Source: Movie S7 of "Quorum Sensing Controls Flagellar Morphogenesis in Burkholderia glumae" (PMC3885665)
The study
B. glumae has one quorum-sensing system, in which TofI makes the signal C8-HSL and TofR is its receptor. The authors compare the wild-type strain (BGR1) with quorum-sensing mutants at 28°C and 37°C, looking at flagellar genes, flagellar shape and placement, and the movement of single cells.

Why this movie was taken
It is one of a set recording individual cell movement by strain, temperature and place of sampling. Here the strain is BGS2, a tofI mutant (tofI::Ω), grown at 28°C for 20 h on a 0.3% soft agar plate with 1 µM C8-HSL added from outside. Cells were taken from the O (outside) region, the outer edge of the ring formed on the plate, and viewed in LB broth. Single panel, phase contrast, 40× objective, no fluorescent marker; bacteria in focus look dark. Clips are stated to run 30 s in total (450 frames here). No clock or scale bar is printed.

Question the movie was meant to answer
How, if at all, do individual tofI mutant cells supplied with C8-HSL move, and what do their paths look like?

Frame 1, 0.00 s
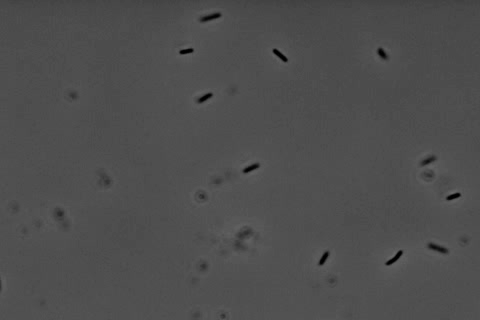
These are single Burkholderia glumae cells, rods that swim by rotating thin helical flagella with ion-driven motors in the envelope. In the wild type, TofI makes C8-HSL, and the signal-bound receptor TofR switches on its target genes. Earlier work in this species links this circuit, through the regulator QsmR, to the flagellar master genes flhDC. The tofI mutant cannot make the signal but should still have TofR, so C8-HSL supplied in the agar should restore the response. The experiment asks whether cells treated this way swim, and whether their paths are straight, curved or broken by turns. Because they come from the ring's outer edge, they probably descend from cells that spread furthest through the agar.

At this moment the cells are dispersed in broth as about a dozen distinct rods, with no clumps among those in focus, so each should be able to move independently. They point in many directions, and some are blurred or foreshortened, which places them at different depths or tilts. One bent rod is about as long as the two other longest cells and shows no constriction, so it is probably a naturally curved single cell rather than a dividing one. Flagella are too thin to see in phase contrast, and one frame cannot separate swimming from drift or Brownian motion; displacement over the next frames must do that.

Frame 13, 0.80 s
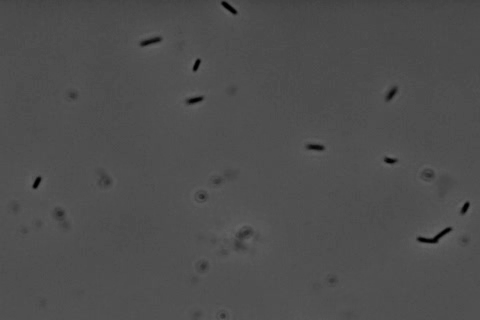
The cells are swimming under their own power. Neighbours travel in different directions while out-of-focus specks stay put, ruling out drift, and several cells cover about three or more body lengths in 0.8 s, far beyond Brownian motion. Flagellar thrust is therefore present in these signal-supplied tofI mutants, though without an unsupplied control the movie cannot credit C8-HSL.

Paths differ between cells. Some run nearly straight along their long axis, while one bends through a smooth arc. Two others stall and turn sharply, one of them after swimming steadily, probably because a motor reversed or slowed and the flagella lost their alignment. Another cell flips end-on and reorients almost in place, and one barely advances, so thrust is uneven across the population.

The bent rod crosses a neighbour without dragging it along, so the current V shape is two cells passing. Its bend flips on the way, as expected if the body rolls against its rotating flagella.

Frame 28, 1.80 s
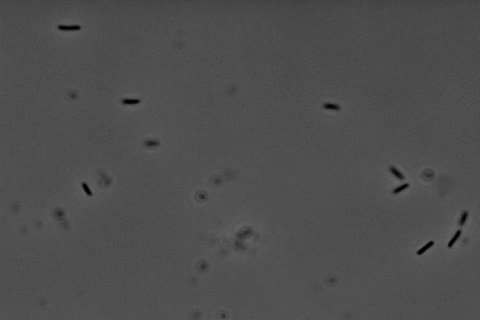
The swimmers are now steering in two ways: smooth curving and abrupt reversal. Four cells bend the same way, clockwise as viewed here, with the body following its path, and one completes nearly a half-circle within this second. Thrust therefore continues through the turn. In other flagellated bacteria, counter-rotation of body and flagella near a surface bends paths in this way, so hydrodynamic drag is a likely cause here, though the cells' depths are unknown.

Two others back up instead of swinging end over end, which suggests their motors switched rotation direction. The curved rod from the earlier V does so while passing a small neighbour, so contact may have contributed, and its axis shifts only about 30°. The other, a fast short cell, goes from leading with one end to leading with the other at about the same speed, while its axis swings by roughly 70°.

The small neighbour pivots through roughly half a turn almost in place, and another rod barely advances, perhaps from weak or uncoordinated flagella or surface attachment. The V has come apart, confirming two separate cells. A different long rod runs leftward nearly straight while its curvature flips from side to side, again fitting body roll.

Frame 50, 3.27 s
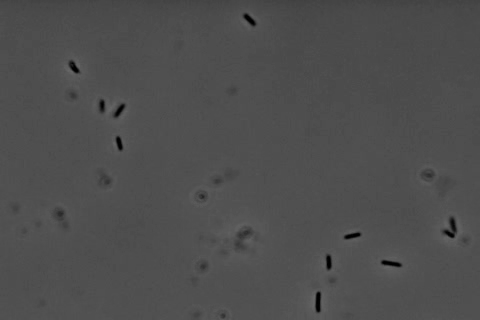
Reversals now dominate several paths, so these cells break up their runs without losing thrust. One cell swims down to the right, halts, then backs away tail-first without swinging round, covering about five body lengths in 0.7 s. Motors that switch rotation direction would do this, giving full thrust either way. A second climbs through a clockwise arc, then slips back the way it came. A third stalls and leaves at a steep angle, probably as its flagella regrouped.

Others run on smoothly. Two more arcs bend clockwise, but one cell first veers counterclockwise before straightening, so the shared handedness is not universal; cells at different depths or surfaces could explain that.

The small pivoting cell swings repeatedly yet shifts about a body length, which argues against fixed tethering and favours poorly coordinated flagella. A newcomer briefly turns end-on mid-run, then continues, showing that swimming is three-dimensional.

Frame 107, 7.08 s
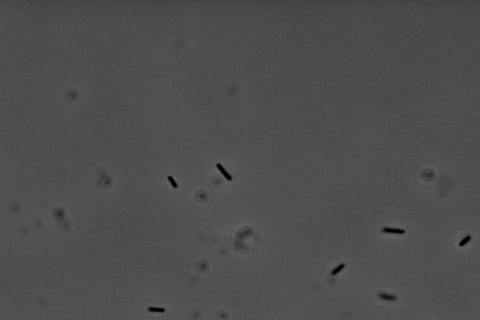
The swimmers now separate into sustained runs and prolonged reorientation. A long rod entering from above runs nearly straight past a small, nearly idle cell, covering about nine body lengths in 1.9 s along its own axis, so its flagella are probably pushing together without a motor switch. A cell along the lower edge keeps a slower, similarly straight course. Another swims downward, then bends clockwise through more than a quarter-turn, renewing the shared handedness seen earlier and fitting, but not proving, drag near a surface.

The small pivoting cell at the far right does the opposite: over three more seconds it swings through several orientations, repeatedly end-on, and shifts little. Its pivoting is therefore lasting rather than momentary, as uncoordinated thrust or weak attachment might produce. A longer rod nearby also stands end-on and then lies flat again, turning in three dimensions.

The small idle cell that the long rod passes is a different one, the swimmer that earlier slipped back from its arc. After nearly two seconds of creeping it advances about three body lengths in 0.6 s, so it could still generate thrust and its stall was temporary. Fewer cells remain because swimmers leave the field or focal plane.

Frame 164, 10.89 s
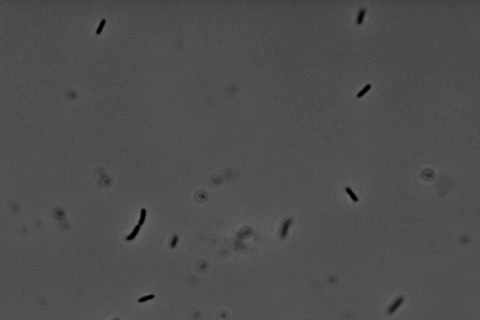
A dividing cell can still swim: a pair of daughters joined at a deep constriction enters from the left and advances about three and a half pair-lengths in 1.9 s. Its path bends counterclockwise, and its curvature changes side, so the pair probably rolls as one body. At least one daughter must therefore have working flagella, and separation is not required for propulsion.

The long rod that had run straight brakes, defocuses, swings steeply and then hardly moves for about two seconds. Brief surface adhesion or lost thrust could explain this, so its straight run was one phase of a mixed behaviour. Another long rod apparently backs up with little change of axis, again suggesting motor reversal.

Two rods cross closely and separate without sticking. The shorter continues in a clockwise arc, while the longer slows sharply and turns counterclockwise. The small cell keeps reorienting while creeping forward, supporting intermittent, poorly directed thrust.

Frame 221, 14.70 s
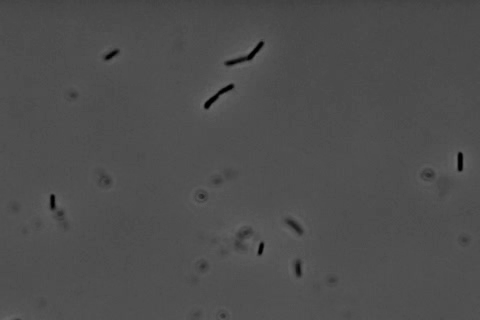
One short cell swims in sustained counterclockwise circles, nearly two full loops in 3.8 s, each about two and a half to three body lengths across. Its axis follows its path, so thrust never stops and a steady sideways force must turn it. A surface could do this, but other cells here curve the opposite way, so a feature of this cell or the surface it faces probably matters.

The dividing pair pauses, reorients and runs as one body, so steering as well as propulsion works before the daughters separate. It stays almost in place for about two seconds while its axis swings one way and then back, then covers about three and a half pair-lengths in 1.9 s along that axis. Thrust from the two daughters probably opposed or misaligned during the pause and then came back into coordination, though brief adhesion could also have held them. A long rod entering at the right swims nearly straight for about nine body lengths, crossing one neighbour without sticking and meeting another end to end at the close.

The blurred long rod near the centre, the former straight runner, rocks through about 120° while its middle swings around a point nearer one end. That favours attachment near that end, with flagella perhaps still turning, although Brownian rocking of a loosely held cell remains possible.

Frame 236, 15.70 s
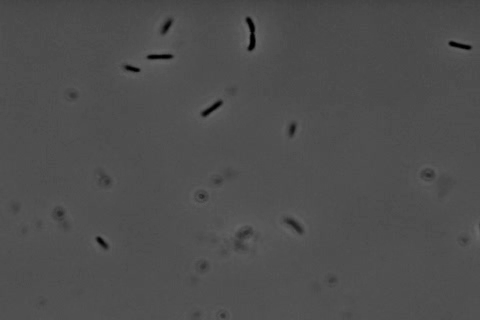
The swimmers that met a moment ago slide apart without sticking, so contact interrupts neither's propulsion. One long rod swims off along its own axis for about three body lengths in 1.0 s, while the other continues on its own line through the meeting and then across the dividing pair, before curving gently clockwise. The pair keeps swimming through this crossing, covering almost two pair-lengths, and its curvature flips near the end, again fitting body roll.

The circling short cell starts a third and tighter counterclockwise turn, swinging from leftward to rightward within about one body length in half a second with its axis following its path. It then advances less than two lengths and stalls, so the steady turning that drove its loops ends as its thrust fails. Another short cell also bends counterclockwise, which weakens drag at one common surface as the explanation for curving.

A third short cell runs nearly straight for eight or more body lengths, the fastest here, blurring as it changes depth. The blurred long rod barely rocks now, which supports attachment but gives less evidence of active flagella.

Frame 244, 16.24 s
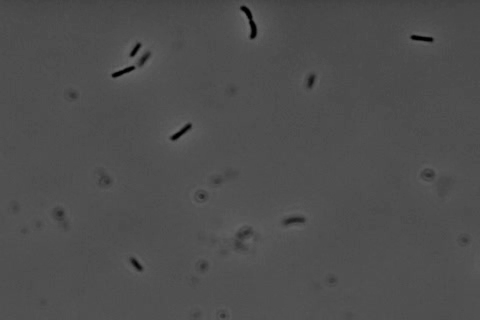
Most cells are in sustained runs at closely matched speeds. Five rods, short and long, cover nearly the same distance in 0.54 s (about 1.6 long-body lengths) in different directions, largely along their own axes. Their thrust therefore seems to scale roughly with drag, perhaps because longer cells carry more flagella, which cannot be seen here. A blurred short cell swims faster, about three of its own lengths.

The dividing pair pauses again: its axis swings aside and back while it advances only about a third of its length. Its curvature flips twice, so flagellar torque is probably still rolling the body although net thrust is weak or misaligned.

A short rod turns clockwise through roughly 110° as a long swimmer crosses its end, then moves away unattached. Its turn began before they touched, so contact may have assisted but did not start it.

The blurred long rod now swings about 50° one way around a nearly fixed point. That renews the case for active torque on an attached cell, without excluding Brownian rotation.

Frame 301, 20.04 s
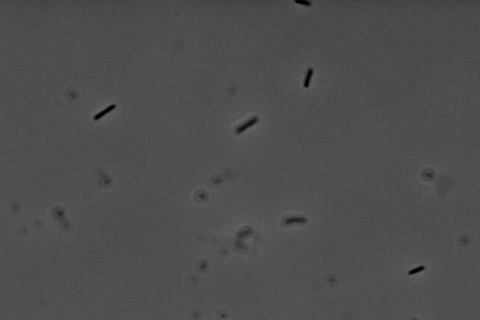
Motor reversal is now the clearest way these cells turn back. The central long rod swims about three body lengths, stops near 18 s, then retraces its line tail-first for more than five, at similar speed and with its axis shifting only briefly. The upper long rod does it twice: near 16.6 s it changes from leftward to rightward swimming with almost no change of axis, then slows, pauses for nearly a second and backs away about four body lengths in 1.3 s. A blurred short cell crosses it during the first reversal, swings through about 100° and leaves upward. The reversals fall at different moments in separated cells, so each cell probably switches its own motors.

Other cells keep running: two short ones enter from below on similar, nearly straight paths. Near the top, a rod swims steadily, then stalls and swings about 70° one way and further back the other.

The blurred long rod sweeps its free end through about 80° and returns to its starting angle without spinning through. It still pivots about the same point near one end, so a single attachment fits, but back-and-forth motion gives no proof of a motor. The dividing pair leaves the field, so its separation cannot be followed.

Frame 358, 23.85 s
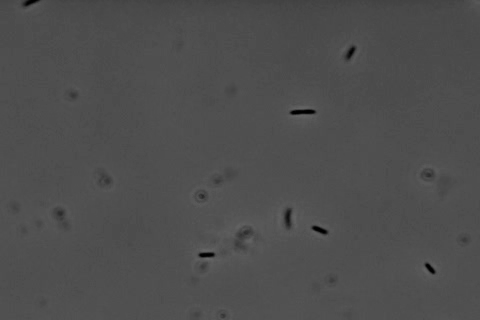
The same cell can reverse repeatedly: the long rod that had backed away at the left slows within about one body length, then heads off in the other direction, covering about eight lengths in 2.5 s. This is its third reversal in under five seconds. Its axis ends only about 35° from where it began, after a brief larger swing, so another motor switch fits better than an end-over-end turn. The central long rod runs on without a stop until it leaves.

Both long rods bend gently clockwise, while a short cell entering from below bends counterclockwise, keeping handedness mixed. Another short cell turns in slow steps from left through downward to right and then up, twice foreshortened, probably as its flagella repeatedly lose alignment.

Two short cells meet in a brief V and part. One apparently runs straight through; the other had already stalled and turned before the contact, and leaves down to the right.

The blurred rod now swings through about 115°, most of the way back, and out again, always about the same point near one end. The hold therefore lets the body turn widely, with active torque likely but unproven.

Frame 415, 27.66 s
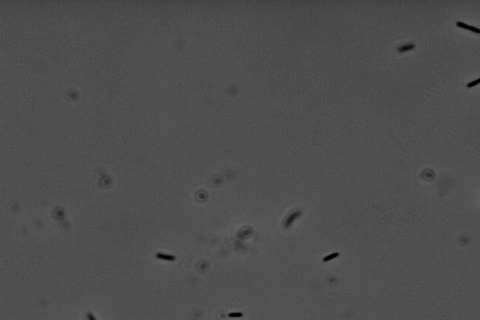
The held blurred rod changes from rocking to turning one way. After swinging slowly it begins near 26.5 s to sweep counterclockwise without going back, about 240° in 1.2 s, for a net turn of about 320° over this interval. Its middle circles the point near one end where it is held, so the direction is clear even though its ends look alike. Sustained one-way turning favours a flagellar motor working against the attachment over Brownian rocking.

Sustained thrust and motor switching still coexist in the free cells, but speeds now differ roughly twofold among the short rods, so the matched speeds I noted at 16.24 s do not hold generally. One enters from the left and, if followed correctly past an oncoming swimmer, covers about 18 body lengths in 2.5 s. The cell it passes makes about seven in 1.9 s and keeps going. Motor speed, flagellar number or distance from a surface could explain the gap.

At the upper right, a long rod swims leftward about 1.5 lengths, pauses, then returns along nearly the same axis, again fitting motor reversal. A short cell beside it repeatedly reorients, once foreshortened, with little net progress for the last two seconds. Several runs bend gently counterclockwise.

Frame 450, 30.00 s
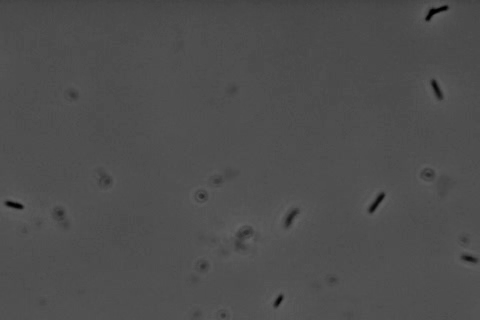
The held rod keeps spinning the same way, about one more full counterclockwise revolution in 2.3 s. Its middle travels round the point near one end where it is held, which makes the sense of rotation unambiguous. Two stretches of continuous one-way turning are hard to explain by Brownian motion and fit a working motor in a cell attached at one place, although the attachment itself cannot be seen.

Among the free swimmers, the fast and slow short cells that passed earlier keep their pace at about 6.7 and 3.5 body lengths per second. Each cell's speed therefore persists for seconds, as differences in flagellation or motor output might produce.

The upper-right short cell resumes slow progress, then turns back; it overlaps an incoming long rod as the clip ends, so whether they stick is unknown. Another long rod stalls and swings about 100° counterclockwise. These signal-supplied mutants clearly swim and reorient, but C8-HSL's contribution needs the unsupplied control.

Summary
*Burkholderia glumae* swims by rotating helical flagella with ion-driven motors. In the wild type, C8-HSL bound to TofR acts through QsmR on flagellar genes; this tofI mutant cannot make C8-HSL and was supplied with it. By 0.80 s the rods swim in different directions while out-of-focus specks stay put, so motors rather than drift move them. Smooth arcs and reversals follow from 1.80 s, and by 7.08 s one long rod runs straight for about nine body lengths while another cell reorients almost in place. Between about 11 and 15 s one short cell swims more than two counterclockwise loops. A dividing pair swims, pauses and swings, and swims again between 10.89 and 16.24 s. Around 16.6 to 24 s, long rods stop and retrace their lines tail-first, which fits motor switching in individual cells. The early straight runner stops near 8.5 s and stays held near one end, first rocking, then from about 26.5 s rotating steadily counterclockwise for about 1.7 turns. Short cells in the last seconds swim steadily at about 3.5 to 6.7 body lengths per second.

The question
The movie clearly answers whether these cells move: most swim actively, shown from 0.80 s onward. Their paths mix nearly straight runs (7.08, 14.70 s), curves of both handedness including full circles (1.80, 14.70, 15.70 s), reversals along the same line (3.27, 20.04, 23.85 s) and sharp or slow reorientations (7.08, 23.85 s). A few cells make little net progress. It does not by itself show what C8-HSL does. In the companion movie of the same mutant without added signal, from the same region at 28°C (Movie S4), many cells also swim over many body lengths, so swimming at 28°C does not require the supplement. At 37°C the companion movies do differ: no tracked unsupplied mutant cell moved more than five body lengths (Movie S6), whereas most supplied ones did (Movie S9). Sampling the ring's outer edge may also favour motile cells. Flagellar number and placement are not visible, and absolute speed cannot be given without a scale bar.

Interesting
First, cells back out tail-first at similar speed, one of them three times (about 16.6, 18.4 and 20.9 s). This could reflect polar flagella that push or pull, as described in *Pseudomonas putida* (PMC5711944). I am confident of the reversals, less so of the mechanism. Fluorescently labelled flagella filmed at high speed, plus a *cheY* mutant, would test it.

Second, joined daughters swim and reorient as one body (10.89 to 16.24 s), so at least one has working flagella before separation. Pauses may mean opposed thrust. The swimming is certain for this one pair; the cause of the pauses is a guess. Labelling flagella through division would show which poles drive the pair.

Third, the held rod progresses from rocking to one-way rotation about a point near one end (8.5 to 30.00 s), perhaps because its attachment loosened while a motor kept turning. I am confident it rotates, unsure why. Faster imaging, with an ionophore to stop the motors or a paralysed *motA* mutant, would separate torque from Brownian motion.

